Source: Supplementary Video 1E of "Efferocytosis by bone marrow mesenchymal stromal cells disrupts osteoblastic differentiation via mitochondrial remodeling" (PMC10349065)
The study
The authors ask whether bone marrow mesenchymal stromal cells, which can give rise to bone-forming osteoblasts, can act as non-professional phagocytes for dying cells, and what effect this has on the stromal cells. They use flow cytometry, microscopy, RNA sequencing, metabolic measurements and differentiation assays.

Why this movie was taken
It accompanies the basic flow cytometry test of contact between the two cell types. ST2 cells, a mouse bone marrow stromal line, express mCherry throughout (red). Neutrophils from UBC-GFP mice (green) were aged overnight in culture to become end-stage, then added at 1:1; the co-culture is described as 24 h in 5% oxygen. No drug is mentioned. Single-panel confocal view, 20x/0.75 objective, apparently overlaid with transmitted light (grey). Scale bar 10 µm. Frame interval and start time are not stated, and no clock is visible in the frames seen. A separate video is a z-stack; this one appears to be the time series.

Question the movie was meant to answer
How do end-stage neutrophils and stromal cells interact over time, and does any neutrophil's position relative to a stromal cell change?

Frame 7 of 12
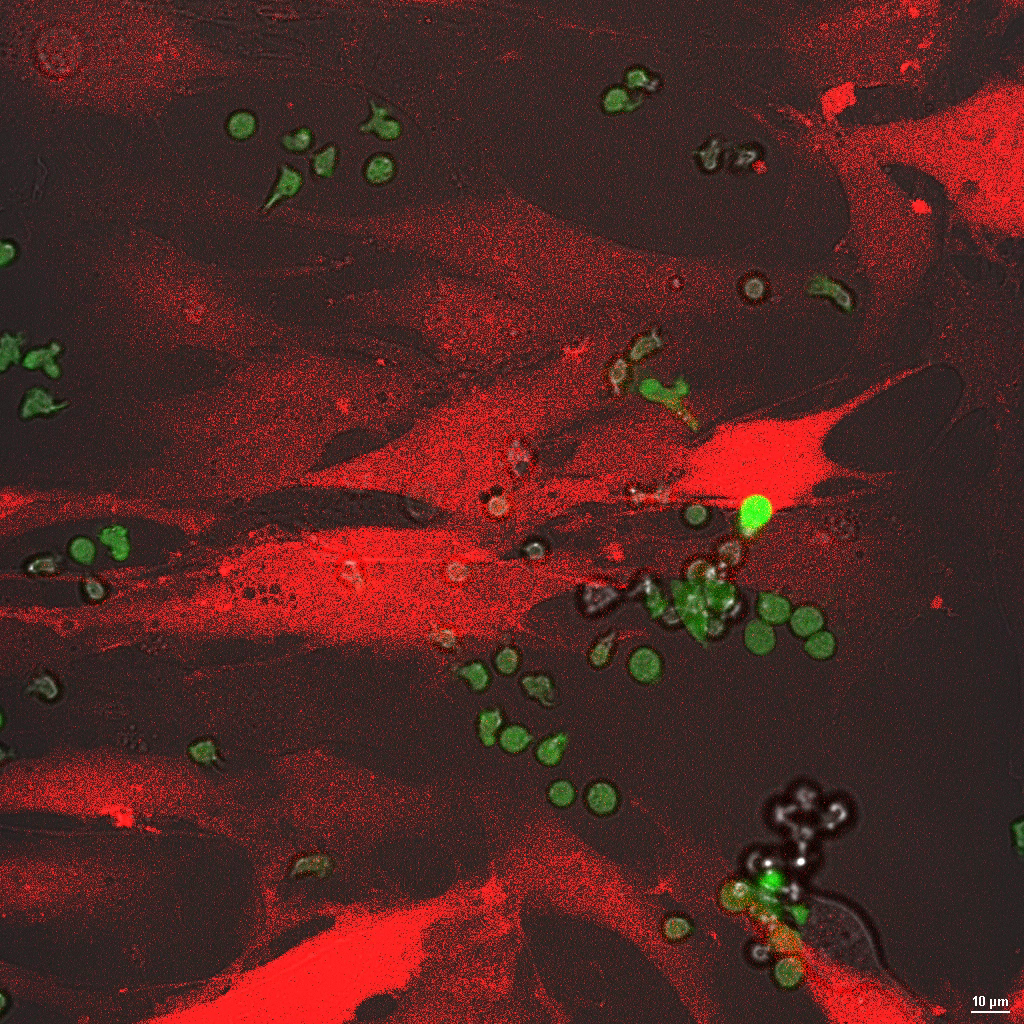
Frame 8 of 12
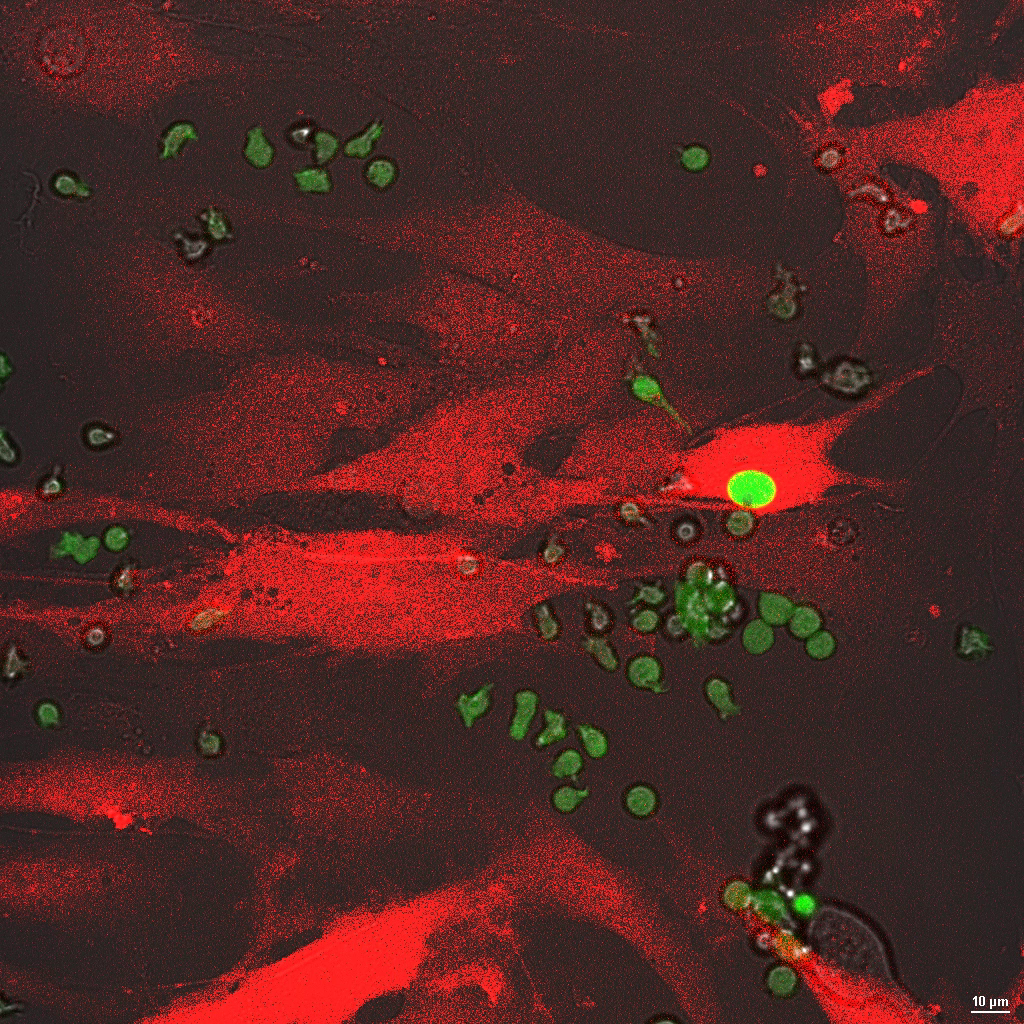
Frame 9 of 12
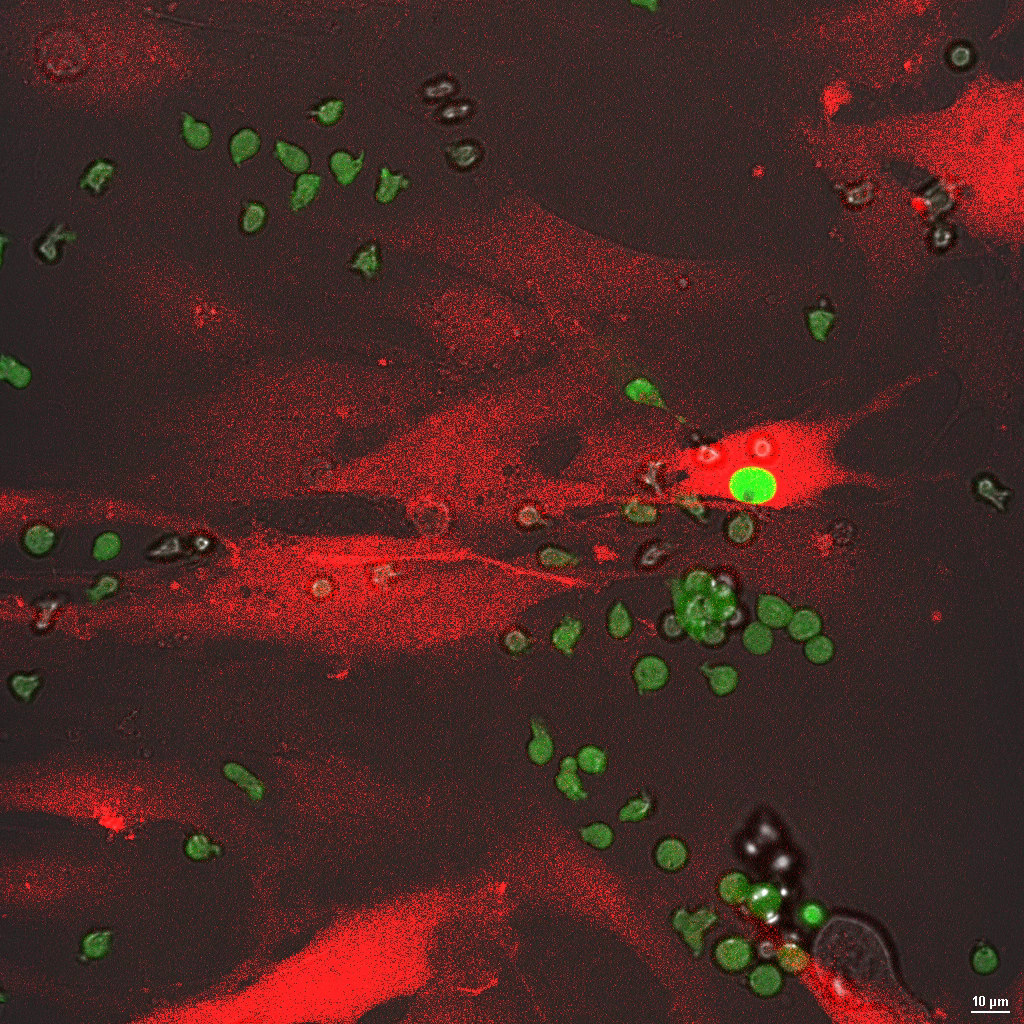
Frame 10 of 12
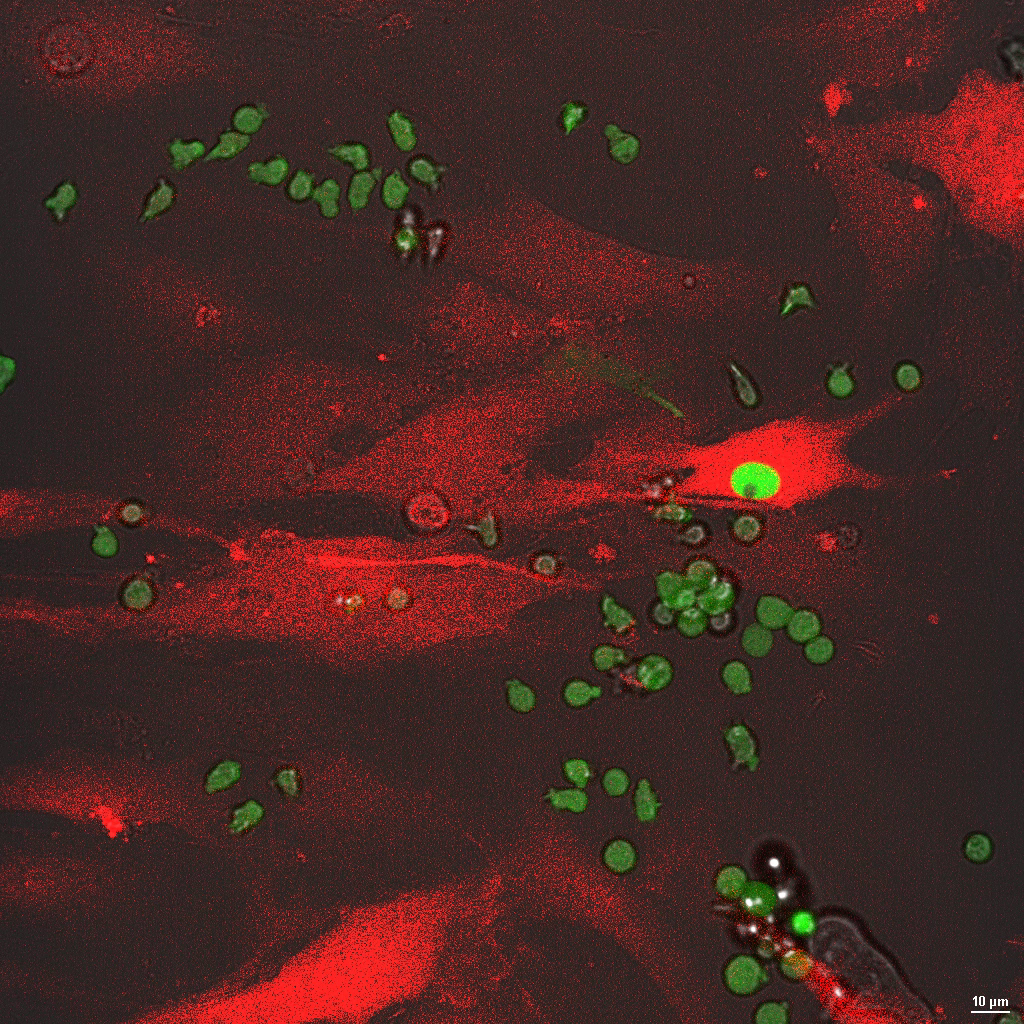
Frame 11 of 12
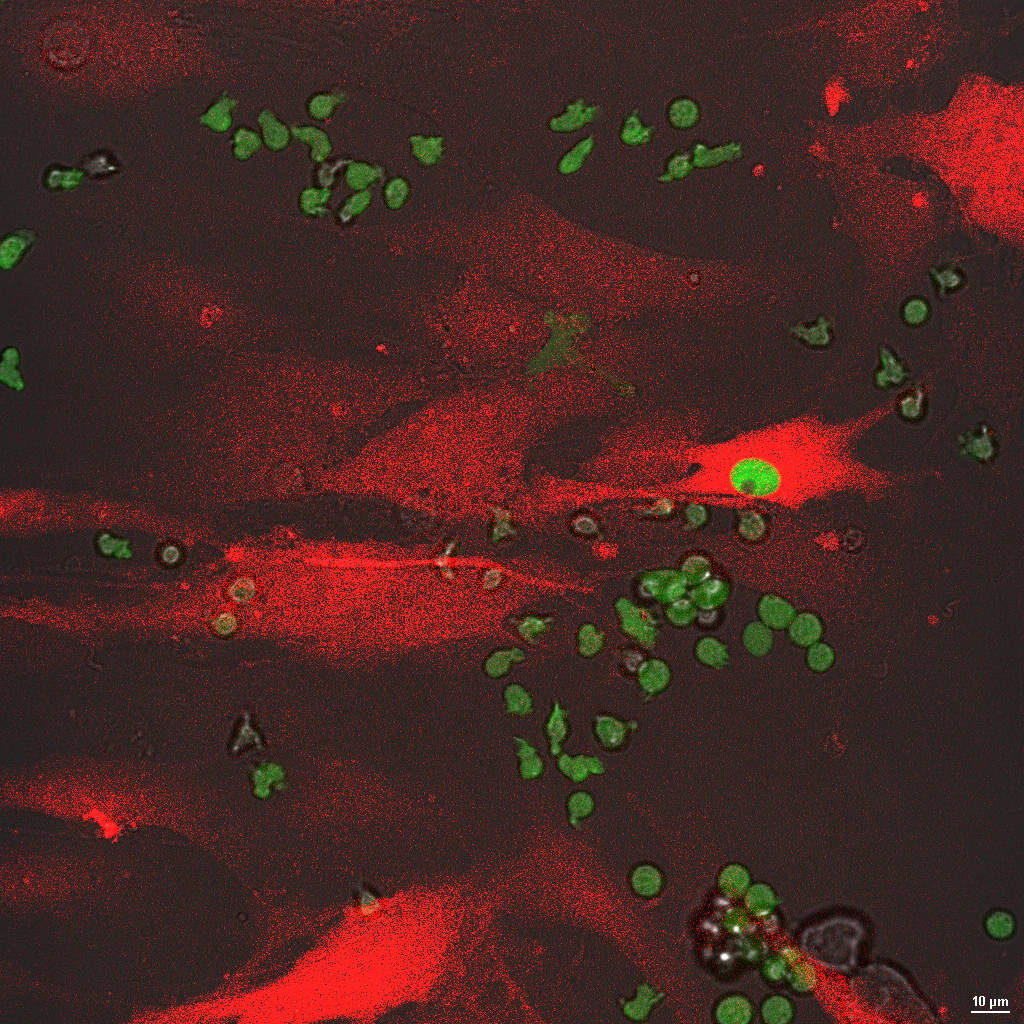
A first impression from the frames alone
An edge-docked neutrophil becomes a larger, fixed, mCherry-bordered oval and then loses GFP. Seen: a compact GFP-high body about 8 by 11 µm at the margin (frame 7) is replaced by an oval about 12 µm wide inside the mCherry outline (frame 8). The oval then stays nearly fixed, and its GFP falls to about half between frames 10 and 12 without shrinkage. Known: GFP is quenched at acidic pH. Inference: uptake into a phagosome that acidifies only after several frames would fit. A pocket, a position under the cell, leakage or focus change are alternatives. This is the movie's best candidate for whole-cell uptake by a stromal cell.

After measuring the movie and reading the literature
One swallowed bright cell dims inside stromal cell
In one event in one movie, a very bright green blood cell enters a bone-marrow stromal cell and then loses at least about half of its green signal while keeping its size; why it dims was not tested.

What could not be tested comes first. No z-section, seal test, pH-stable label, pH inhibitor or viability label exists for this cell, and the frames carry no times. The cause of the dimming is therefore untested, and everything below rests on one event.

What is seen is clear. A round GFP-bright cell about 8.7 µm wide reaches an mCherry-positive ST2 cell. In frame 3 its ST2-facing side carries an mCherry cap, and in frames 4-6 mCherry overlies it as its GFP disc shrinks. In frame 7 it is pear-shaped and half inside the margin. From frame 8 a 12.7 x 9.6 µm oval fills a dark hole in the mCherry, and its bright refractile edge has gone. At frame 12 it is the only 1 of 52 GFP objects with a dark core in a bright mCherry ring.

Its GFP then falls: 208, 167, 109 in frames 10-12 at 86-88 µm². Four fixed GFP cells nearby stay flat, the hole's host-side edge stays equally sharp, and host green does not rise. Bleaching, focus and leakage are thus unlikely, though not all evidence agrees. Field mCherry also drops over frames 8-12, the rim is weak on its lower side and closed in only 2 of 5 frames at my threshold, and the other very bright cell varies and is missing in frame 11. An open pocket therefore remains possible.

The first reader's delay is weaker than it looked. Frames 8-10 are partly clipped. Frame 12 brightened threefold and clipped gives the same edge width and area as frames 8-9, so the true fall may be about threefold and may start between frames 9 and 10. The oval also moves about 5 µm, and its larger outline may be flattening.

The best explanation is whole-cell uptake (about 0.8) followed by acid quenching of GFP, perhaps with digestion (about 0.6). Digestion alone, an open pocket and entry of a live cell are the main rivals. The cargo is about four times brighter than the median GFP cell, so it may not be a typical neutrophil.

The source paper shows this same cell in Fig. 1C,D, matching frame 10, as uptake leaving a void. The figures, supplements and passages opened do not describe the fade. Gradual GFP quenching in engulfed apoptotic cells is known in macrophages (PMC7612538) and underlies epHero (PMC11024195). What remains new is a single-cell example in a stromal cell. Movie 1F has no time axis and cannot test it.

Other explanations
1) Digestion of GFP or loss through a permeable corpse, without low pH: about 0.2. Fits the pixels as well as acidification does.
2) Open pocket or position under/over the ST2 cell: about 0.15. For: weak lower rim. Against: dark void with steady edge on the host side.
3) Focus change as cause of the fade: about 0.07. For: field mCherry falls, and the other bright cell changes with plane. Against: steady neighbouring GFP cells, steady void edge, no shrinkage.
4) Leak into the host cytosol: about 0.05. Host green does not rise (1.33, 2.35, 1.31, 1.40, 1.24); display clipping weakens this.
5) GFP bleaching: below 0.03. Fixed GFP cells are flat.
6) Frame 7 cell is a different cell: about 0.1. A refractile body with blurred GFP stays at the spot in frame 6.
7) Entry of a live cell: about 0.15, overlaps with the above; no viability label. The cargo is about 4 times brighter than the median GFP cell, so its identity as a typical neutrophil is assumed.

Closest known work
Nearest opened: PMC7612538 (CharON; passages read). In macrophages, GFP of engulfed apoptotic cells gradually quenches as the phagolysosome acidifies, after a lag. Same: uptake, then GFP fall. Differs: phagocyte, cargo, and a pH sensor was used.
PMC11024195 (epHero; passages read): eGFP (pKa about 6) in apoptotic targets quenches in acidic phagosomes; quenching alone does not show degradation.
PMC10349065 (source; passages read): same cell, uptake reported, fade not described.
PMC6695441 (passages read): non-professional phagocytosis in 21 normal cell lines, by static counts in the passages read.
PMC6494422 (abstract only): neutrophils enter megakaryocytes by emperipolesis.
PMC4922577 (abstract only): acidification after engulfment in Drosophila epithelial cells.
Left as new: only that the fade is visible for one cell inside a bone marrow stromal cell.

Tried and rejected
Plateau or lag of about three frames: withdrawn after the clipping simulation.
Swelling from about 58 to 96 µm²: not claimed; flattening and clipping can give it.
Other bright cell as a steady control: narrowed, since it varies and vanishes in frame 11.
GFP bleaching: fixed cells flat. Drift: below 0.5 px.
First red-threshold mask failed in 4 of 6 frames and was replaced by a half-maximum GFP mask. The closed-void search found the known void in only 2 of 5 frames, so its silence elsewhere does not count as absence of other voids.
Two small host-green ROIs were dropped because one overlapped GFP objects.

